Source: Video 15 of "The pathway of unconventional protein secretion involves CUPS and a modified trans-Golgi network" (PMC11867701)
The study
The authors starve budding yeast in potassium acetate, which triggers secretion of proteins that lack a signal sequence. They study how the Grh1-marked compartment called CUPS (compartment for unconventional protein secretion) forms, and what the trans-Golgi network (TGN) and its lipid flippase Drs2 do in this.

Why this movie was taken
It is one of several 3D live recordings of Grh1 together with a TGN or SNARE marker early in starvation. Live cells express Grh1-2xmCherry (magenta, marks CUPS in starvation) and Drs2-3xGFP (green, a transmembrane flippase found at the TGN during growth), with no deletion mutation mentioned. They were kept in 2% potassium acetate for 1 h, then imaged by super-resolution confocal live imaging microscopy (SCLIM) at room temperature. Single panel: a deconvolved 3D rendering with X, Y, Z axes; one grid unit is 0.528 µm. Frames are 10 s apart, played at 20× speed; no clock is printed. The caption says "same cell as in Video 4", probably a numbering slip for Video 13; the colours are taken from the related figure legend.

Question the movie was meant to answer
What do Drs2-labelled structures look like early in starvation, and where are they relative to Grh1-labelled structures over time?

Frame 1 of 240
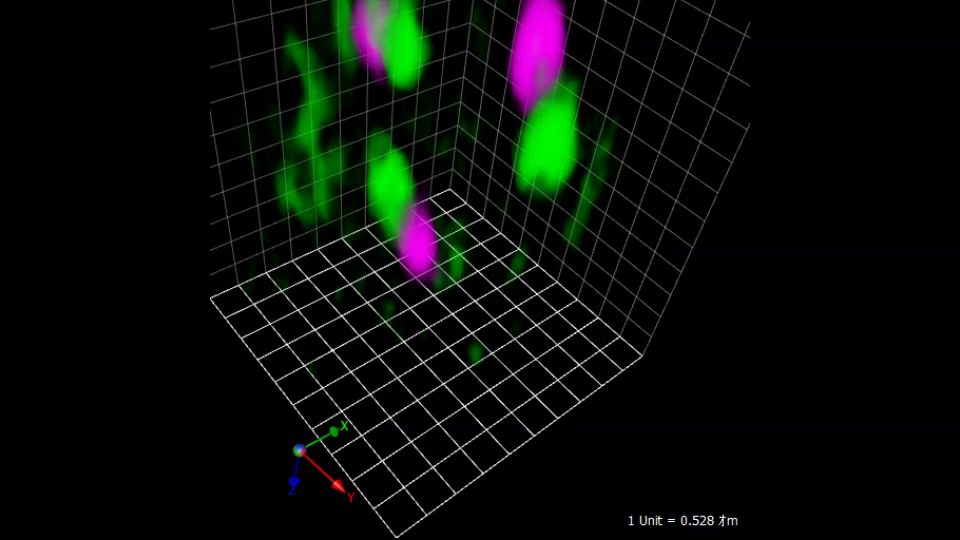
This starving yeast cell already holds separate Grh1 and Drs2 compartments, several of them side by side. In growing yeast, Grh1, a GRASP-family peripheral protein, associates with ER exit sites and early Golgi. The TGN is a set of scattered, short-lived cisternae that mature and break up into carriers. There Drs2 flips phosphatidylserine to the cytosolic leaflet, which helps curve the membrane and recruit the machinery that forms vesicles. Potassium acetate removes fermentable carbon and nitrogen, growth-linked secretion falls, and Grh1 gathers into CUPS, linked to export of proteins lacking a signal sequence. The movie asks whether Drs2 membranes merely neighbour CUPS, touch them transiently, or contribute to them.

After about 1 h of starvation, three Grh1 bodies of different sizes are in view. The largest, at right, abuts a large Drs2 body, and the middle-sized one, at upper left, is flanked by Drs2, with overlap only at the borders. That fits adjoining compartments better than one shared membrane. The smallest, lowest in view, has only a faint Drs2 element close by. The compact Drs2 body that seems to touch it lies about 3 µm away, nearer the middle-sized Grh1 body, when the same cell is seen from other angles (Videos 13 and 14), so that contact is only line of sight. Drs2 also labels fainter membranes away from Grh1: a ribbon-like group that looks from above like clustered small elements, a thin strip and puncta. One time point cannot tell stable contact from chance proximity, nor show whether starvation enlarged these Drs2 bodies.

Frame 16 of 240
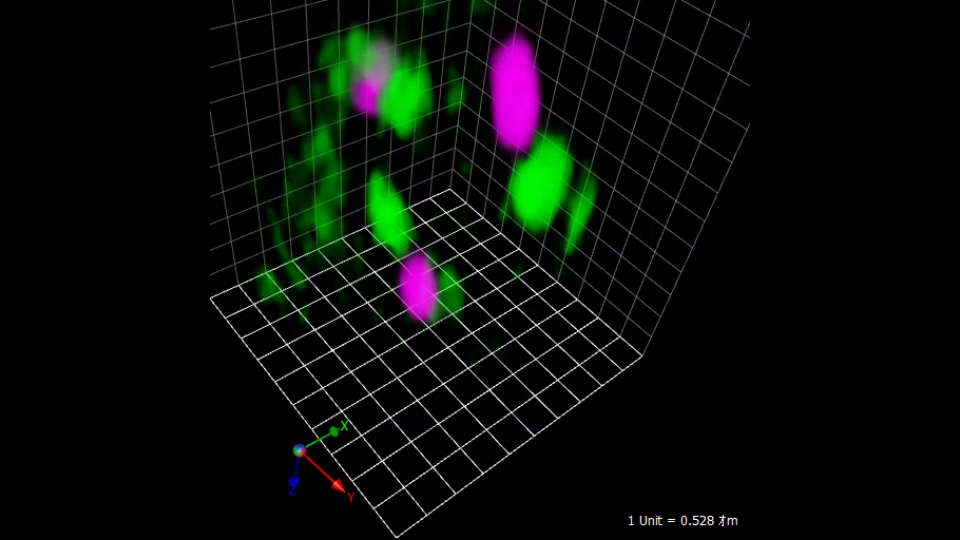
The Grh1 bodies keep their nearest Drs2 neighbours over the first 10 s, which is too short to tell a lasting association from chance proximity. Every compartment shifts together along the optical axis, so the whole cell or the focus probably moved, not the compartments within it. A growing cell's TGN cisterna typically lasts a few minutes [PMC6703704], so persistence over 10 s says nothing yet about whether starvation slows turnover.

The contacts do change in detail. The largest Grh1 body loses most of its overlap with Drs2 and now meets it edge to edge. The faint Drs2 element beside the smallest Grh1 body brightens and comes up against it, by gaining Drs2 or by moving in. The middle-sized Grh1 body, now more fully in view, is flanked by Drs2 on both sides. Seen along the optical axis (Video 13), the overlap there is a narrow band where the two meet, so much of the apparent overlap is probably one compartment lying in front of the other.

The fainter Drs2 membranes remodel more: the ribbon is now patchy, and an isolated punctum has gone, consistent with smaller TGN elements or carriers exchanging membrane, though no fission or fusion is resolved.

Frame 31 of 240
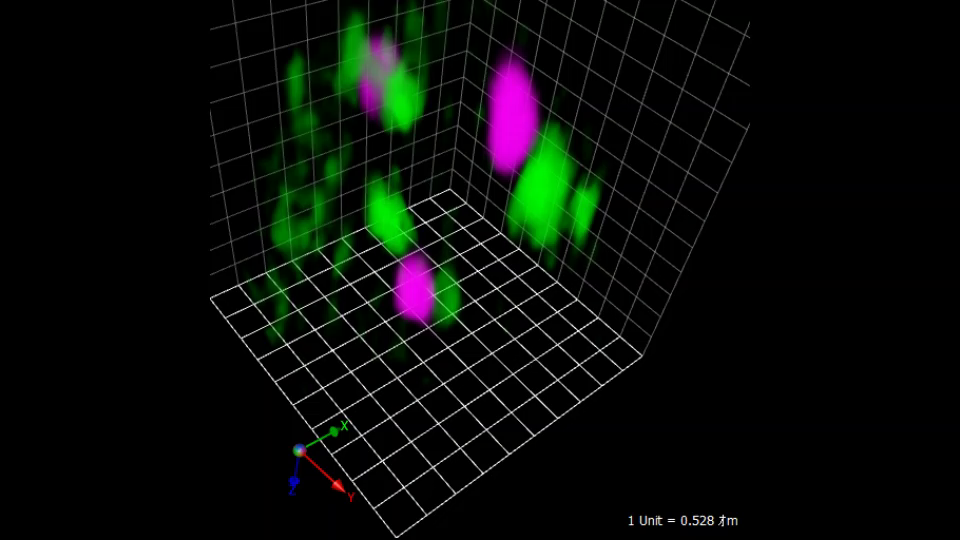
The largest Grh1 body moves on its own against its Drs2 partner between 10 and 20 s. It slides along the optical axis while the partner stays nearly still, turning an end-to-end contact into a longer side-by-side border. Because the other compartments barely move, this is local movement rather than cell or focus drift. The two compartments are probably loosely held or merely crowded together, not rigidly joined.

The smallest Grh1 body keeps its one close Drs2 neighbour, which brightens slightly, with little overlap; the compact Drs2 body on its other side only lines up with it along this view. The middle-sized Grh1 body is still flanked and partly overlapped, but from other angles the Drs2 body lies against its side, which favours close apposition.

The Drs2 membranes away from Grh1 again change most: the patchy ribbon now includes a loop-like arrangement, perhaps a curved or perforated cisterna or a chain of small elements. Starvation has therefore not frozen all Drs2 membranes.

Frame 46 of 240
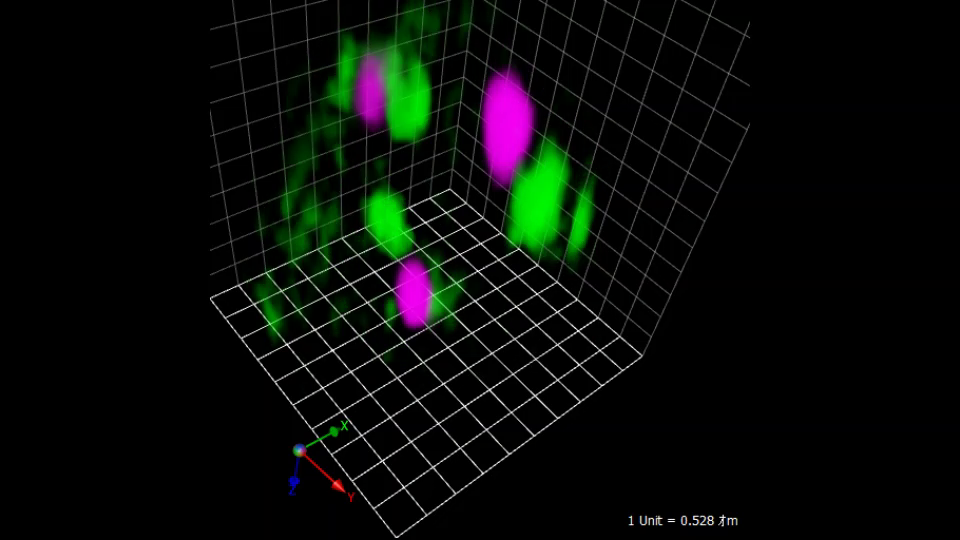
Drs2 membranes next to Grh1 are now remodelling too, while all three Grh1 bodies persist at 30 s. Beside the smallest Grh1 body, the compact Drs2 neighbour has become a dimmer, irregular patch with faint extensions. Total Drs2 signal falls only about 3% over these 10 s, so general bleaching is an unlikely cause. The neighbour is probably tubulating or shedding carriers, as a maturing TGN cisterna would, but no fission is resolved.

The middle-sized Grh1 body now shows more separately from Drs2, with overlap mainly toward its upper end. From other angles it still abuts the same elongated Drs2 body along one side, so the contact persists and the compartments are mostly side by side. The larger Drs2 flank there has broadened into two lobes as the opposite one thins, consistent with membrane redistribution or fusion.

The largest Grh1 body holds its side-by-side contact, so individual Drs2 membranes differ in stability. Farther from Grh1, the loop has dispersed into patches, so it was a transient arrangement.

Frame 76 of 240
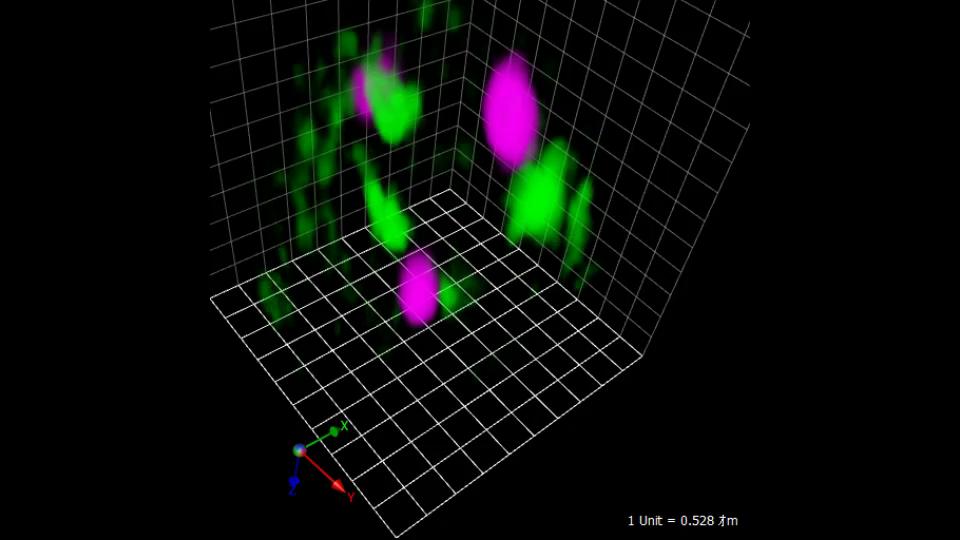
The Drs2 membranes keep remodelling around three lasting Grh1 bodies between 40 and 50 s. The compact Drs2 body below the middle-sized Grh1 body progressively draws out a tapered extension. This could be a tubule, the kind of curved membrane flippase activity can favour, but it runs mostly along the poorly resolved optical axis, and a small element docking end-on would look similar.

The middle-sized Grh1 body is again heavily overlapped here: the two-lobed Drs2 flank has become a wedge lying across it, with Grh1 showing on both sides. Other angles still show Drs2 beside it with a narrow overlapping border, so the wedge is mostly Drs2 passing in front rather than a merged compartment.

Beside the smallest Grh1 body, the Drs2 patch first dwindles against the Grh1 edge at 40 s, then regains a bright, compact spot at 50 s, so it did not simply mature away; it recondensed or received new membrane. The largest Grh1 body shifts back toward end-to-end contact, its tip overlapping Drs2 at 40 s, and stays adjacent, supporting a loose, mobile association.

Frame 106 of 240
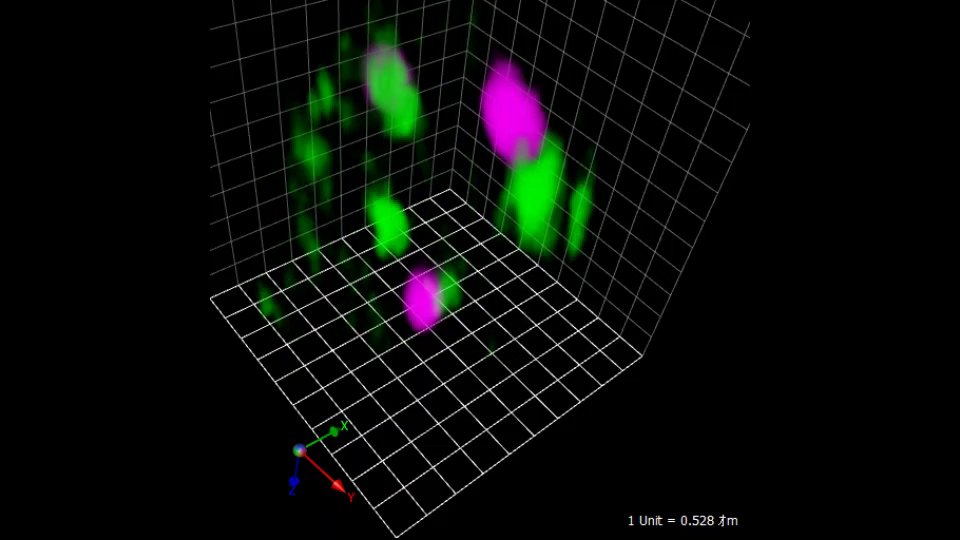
The Grh1 compartments and nearby Drs2 membranes are shifting against each other within tens of seconds, now at 70 s. On the smallest Grh1 body, the single Drs2 neighbour dims at 60 s, then brightens at 70 s and overlaps the Grh1 edge from other angles too. It fluctuates, but nothing shows one partner replacing another.

The largest Grh1 body is elongated, and its long axis swings by about 30° over 20 s as its tip overlaps Drs2, so the pair stays in contact while changing its geometry. Drs2 appears to overlie almost all of the middle-sized Grh1 body, leaving only a rim visible, but seen along the optical axis Drs2 covers only about a tenth of it, at one border. The near-complete covering is therefore mostly Drs2 lying in front.

The compact Drs2 body loses its tapered extension, by retraction, scission or departure of a docked element, and rounds up. The gap that opens between it and the smallest Grh1 body is no loss of contact, because the two already lay about 3 µm apart.

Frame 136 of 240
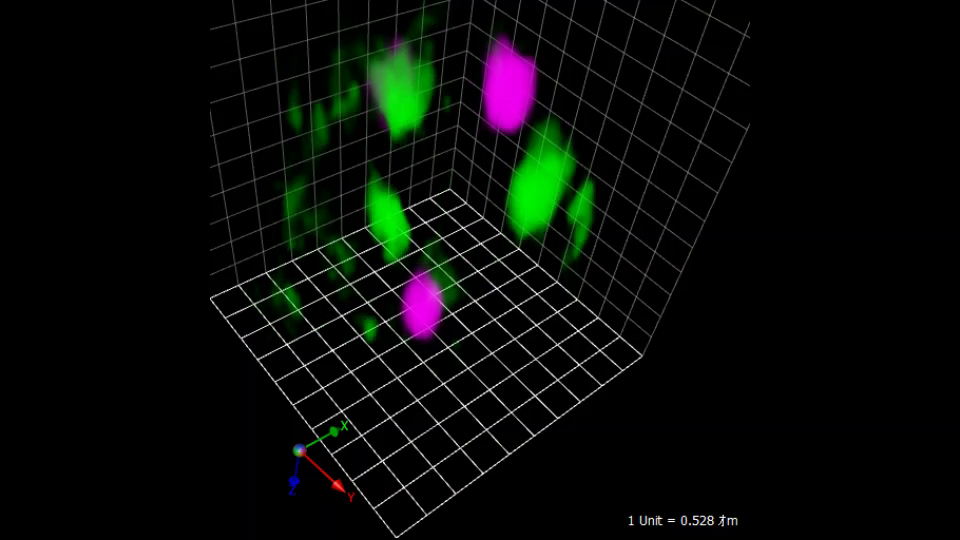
The largest Grh1 compartment is now letting go of its Drs2 partner, between 80 and 90 s. It first looks two-lobed, with only its lower edge near Drs2, then becomes compact and pulls away, leaving a gap of roughly 0.2-0.5 µm that is visible from other angles too. Its large Drs2 partner stays bright. Seen along the optical axis, the Grh1 body stays elongated while its long axis swings one way and then back by nearly 50°, so the lobes may be its long face coming into view rather than true deformation, though a cluster of membranes that flexes remains possible. The swing accompanies release; whether it causes it is unknown.

The smallest Grh1 body also loses its Drs2 neighbour, which shrinks and separates at 80 s before a dimmer patch reappears alongside, from the same element or a new one. Only the middle-sized body keeps close contact throughout: its elongated Drs2 neighbour stays against one side, and the compact Drs2 body comes almost up to it at 90 s. The broad Drs2 mass covering it here is largely stacking.

The compact Drs2 body again lengthens into a tapered end, consistent with repeated tubulation. Contact with CUPS is thus reversible at two of the three Grh1 bodies.

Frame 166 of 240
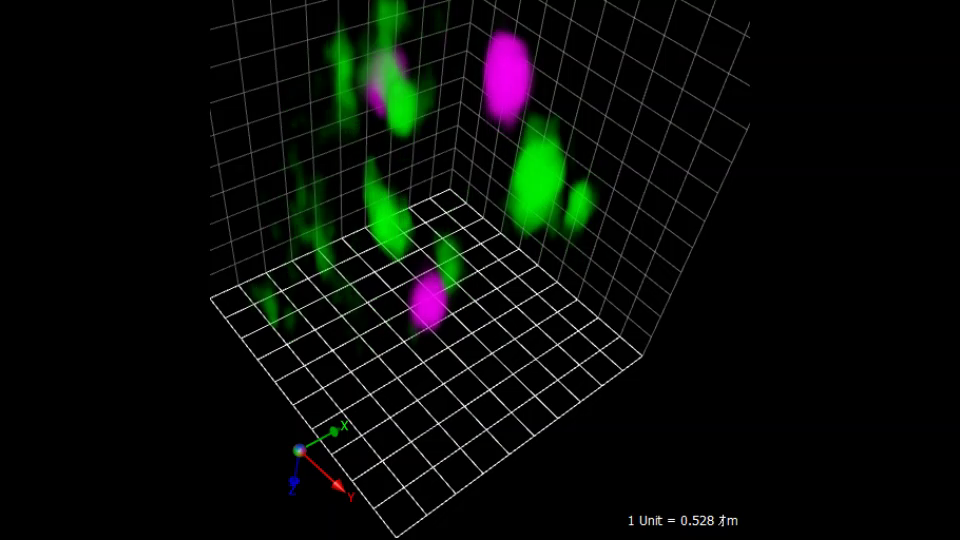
At about 110 s, a Drs2 membrane is gathering again beside the smallest Grh1 compartment while the largest stays free of Drs2. At the smallest Grh1 body, the dim Drs2 patch brightens over two time points and condenses into a compact element touching its edge, a contact also seen from other angles. It probably gained Drs2 by fusing with smaller elements or by maturing in place, but no delivery is seen.

At the middle-sized Grh1 body, the broad Drs2 mass narrows to a compact lobe and Grh1 shows on both sides. A Drs2 strand then extends above it. Other angles show the elongated Drs2 membrane still lying along one side of the Grh1 body, so the contact is kept while much of the earlier overlap was Drs2 stacked in front. The narrow border could still be shared membrane.

The largest Grh1 body stays intact and bright without touching its former Drs2 neighbour, so continuous contact is not needed to hold it together over about 30 s. The compact Drs2 body keeps its tapered end at both time points, favouring an attached tubule over a briefly docked element.

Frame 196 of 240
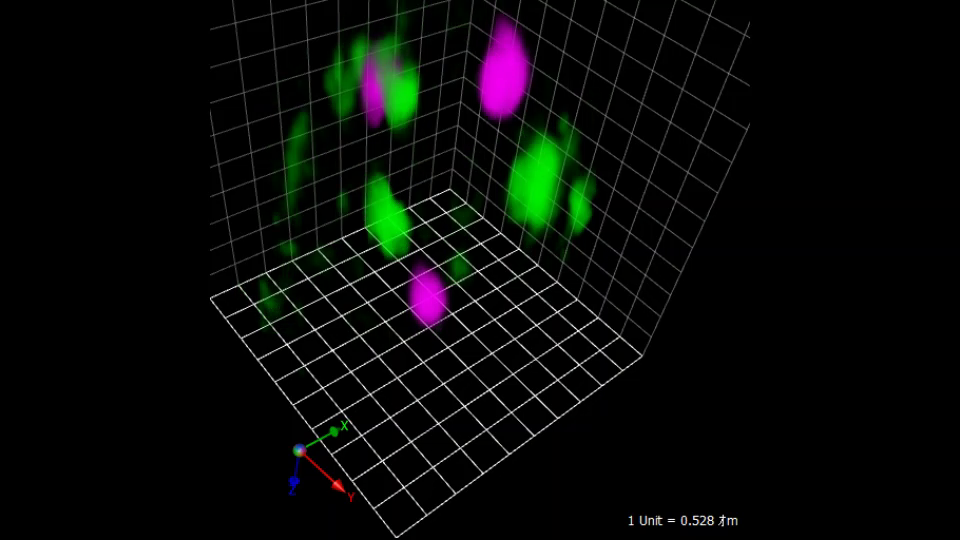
The Drs2 membrane beside the smallest Grh1 body is letting go and fading, about 130 s into the recording. It first moves to the edge and leaves a small gap, then shrinks over the next 10 s to a dim punctum. Other Drs2 structures stay bright, so this element probably lost Drs2 into carriers or dispersed, as a maturing TGN cisterna would. The Grh1 body stays compact, so it does not depend on that neighbour over this time.

The largest Grh1 body moves farther from its former Drs2 partner, to roughly 0.5-0.9 µm, and shows a tapered end on its far side. The taper lies along the poorly resolved optical axis and its outline from above hardly changes, so it is weak evidence of deformation. The middle-sized Grh1 body first lies partly behind Drs2, then emerges as a strip between Drs2 elements; from other angles its elongated neighbour stays along one side, so the changing overlap is mostly stacking on a real border contact.

The thin Drs2 strip near the cell's other side almost vanishes at 120 s and is bright again at 130 s, so fading can reverse within 10 s. The compact Drs2 body loses its long taper, briefly narrows at its opposite end, then becomes blunt, which fits short-lived tubules, but scission is not resolved.

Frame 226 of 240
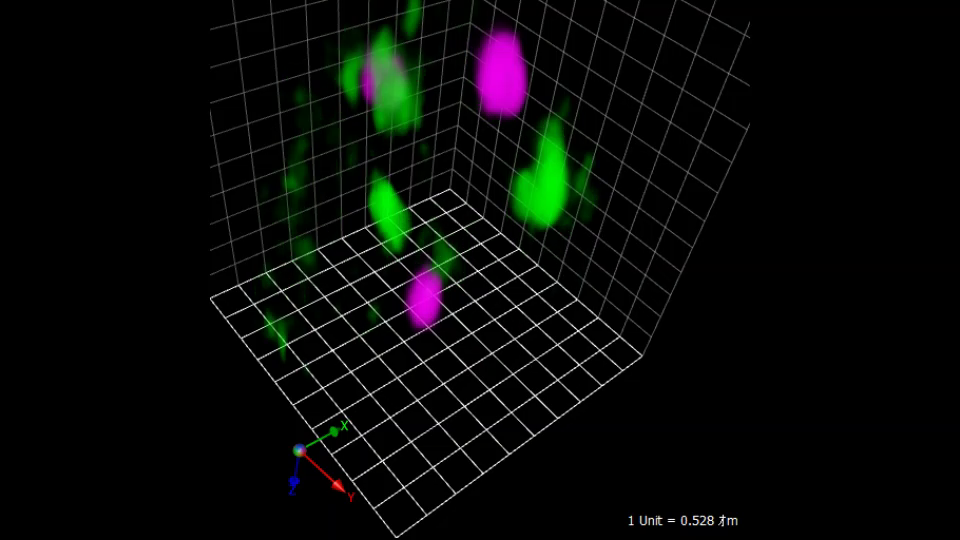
The smallest Grh1 compartment regains a Drs2 neighbour by about 150 s. The dim punctum beside it is replaced by a thin strand, then by a broader, still faint patch that touches the Grh1 body's edge. This weakens my reading that the earlier fading was terminal TGN maturation: the same membrane may have regained Drs2, or a new element may have arrived.

The largest Grh1 body becomes blunt and drifts farther off, roughly 1 µm from its former Drs2 partner. That partner first lengthens, then becomes two-lobed; one lobe points along the optical axis toward the level of the Grh1 body, but no contact is remade. The thin Drs2 strip fades again. It lies about 2 µm from the partner when seen from above, and it has already faded and recovered once, so fading, movement of membrane or passage out of detection is more likely than fusion with the partner.

Drs2 appears to cover almost all of the middle-sized Grh1 body, then exposes one side. From other angles its elongated Drs2 neighbour lies against the same side throughout, so close association persists through remodelling and the covering is mostly stacking. Shared membrane at the narrow border cannot be excluded.

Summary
In growing yeast, Drs2 flips phospholipids at the TGN, supporting membrane curvature and carrier formation. Starvation gathers Grh1 into CUPS. After about 1 h in potassium acetate, this cell already has three compact Grh1 bodies, so the movie shows their behaviour rather than their formation. The recording covers about 150 s. Videos 13 and 14 show the same cell from other angles and separate real contacts from line-of-sight overlap.

The largest Grh1 body touches a large Drs2 body until about 70 s, sliding and swinging against it. It separates at about 80-90 s and drifts roughly 1 µm away by 150 s. The middle-sized Grh1 body stays against one elongated Drs2 body throughout, while a compact Drs2 body nearby comes and goes from its other side. The smallest Grh1 body has one faint Drs2 neighbour that touches it for most of the first 70 s, separates, condenses again by 110 s, fades around 130 s and partly returns by 150 s. Large Drs2 bodies persist while changing shape, whereas fainter ribbons and puncta disperse and rearrange. Grh1 bodies outlast changes in their Drs2 contacts.

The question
The movie answers this partly. Early in starvation, Drs2 labels a few large, bright bodies plus dim strips, patches and puncta (frames 1 and 31). Most Drs2 signal is separate from Grh1, but some abuts it or overlaps it at a narrow border. Contact persists at the middle-sized body (all frames), comes and goes at the smallest (106, 166, 226), and is lost at the largest (contact in 106, a gap from 136). Near-complete covering of the middle-sized body (106, 211) is mostly stacking, because other angles show the two side by side; shared membrane at the border remains possible. One cell, without a matched growth or mutant recording, cannot show whether starvation enlarged Drs2 structures or whether they contribute membrane to CUPS.

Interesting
1. Drs2 membranes differ in stability: large bodies last about 150 s while faint ones reorganise within 10-20 s. In the study's growth movie (Video 8, another tag), some Drs2 spots vanish within about 20 s, but growing TGN cisternae can last a few minutes [PMC6703704], so slowed maturation is only a guess. Total Drs2 signal also falls by about 40%, so bleaching may hide faint structures. Test: follow Drs2 with early and late TGN markers for longer, in growth and starvation.

2. The compact Drs2 body repeatedly gains and loses a tapered end (present at about 40-50 and 90-110 s, blunt at 70 and 130 s). This could be tubulation by flippase-driven curvature, docking of small elements, or axial blur of a neighbour, since the taper lies mostly along the optical axis. Shape change is clear, mechanism uncertain. Test: faster imaging with clathrin-adaptor markers in wild-type and flippase-dead Drs2 cells.

3. The largest Grh1 body is elongated and swings its long axis by tens of degrees just as it parts from Drs2. Its brief two-lobed look may be this turn, though a flexing cluster of membranes is possible; electron tomography shows later CUPS as collections of vesicles and tubules [PMC4868542]. Detachment is clear in three views; a causal link to the swing is a guess. Test: ask in many cells whether rotation precedes separation, and whether depolymerising actin or microtubules stops either.

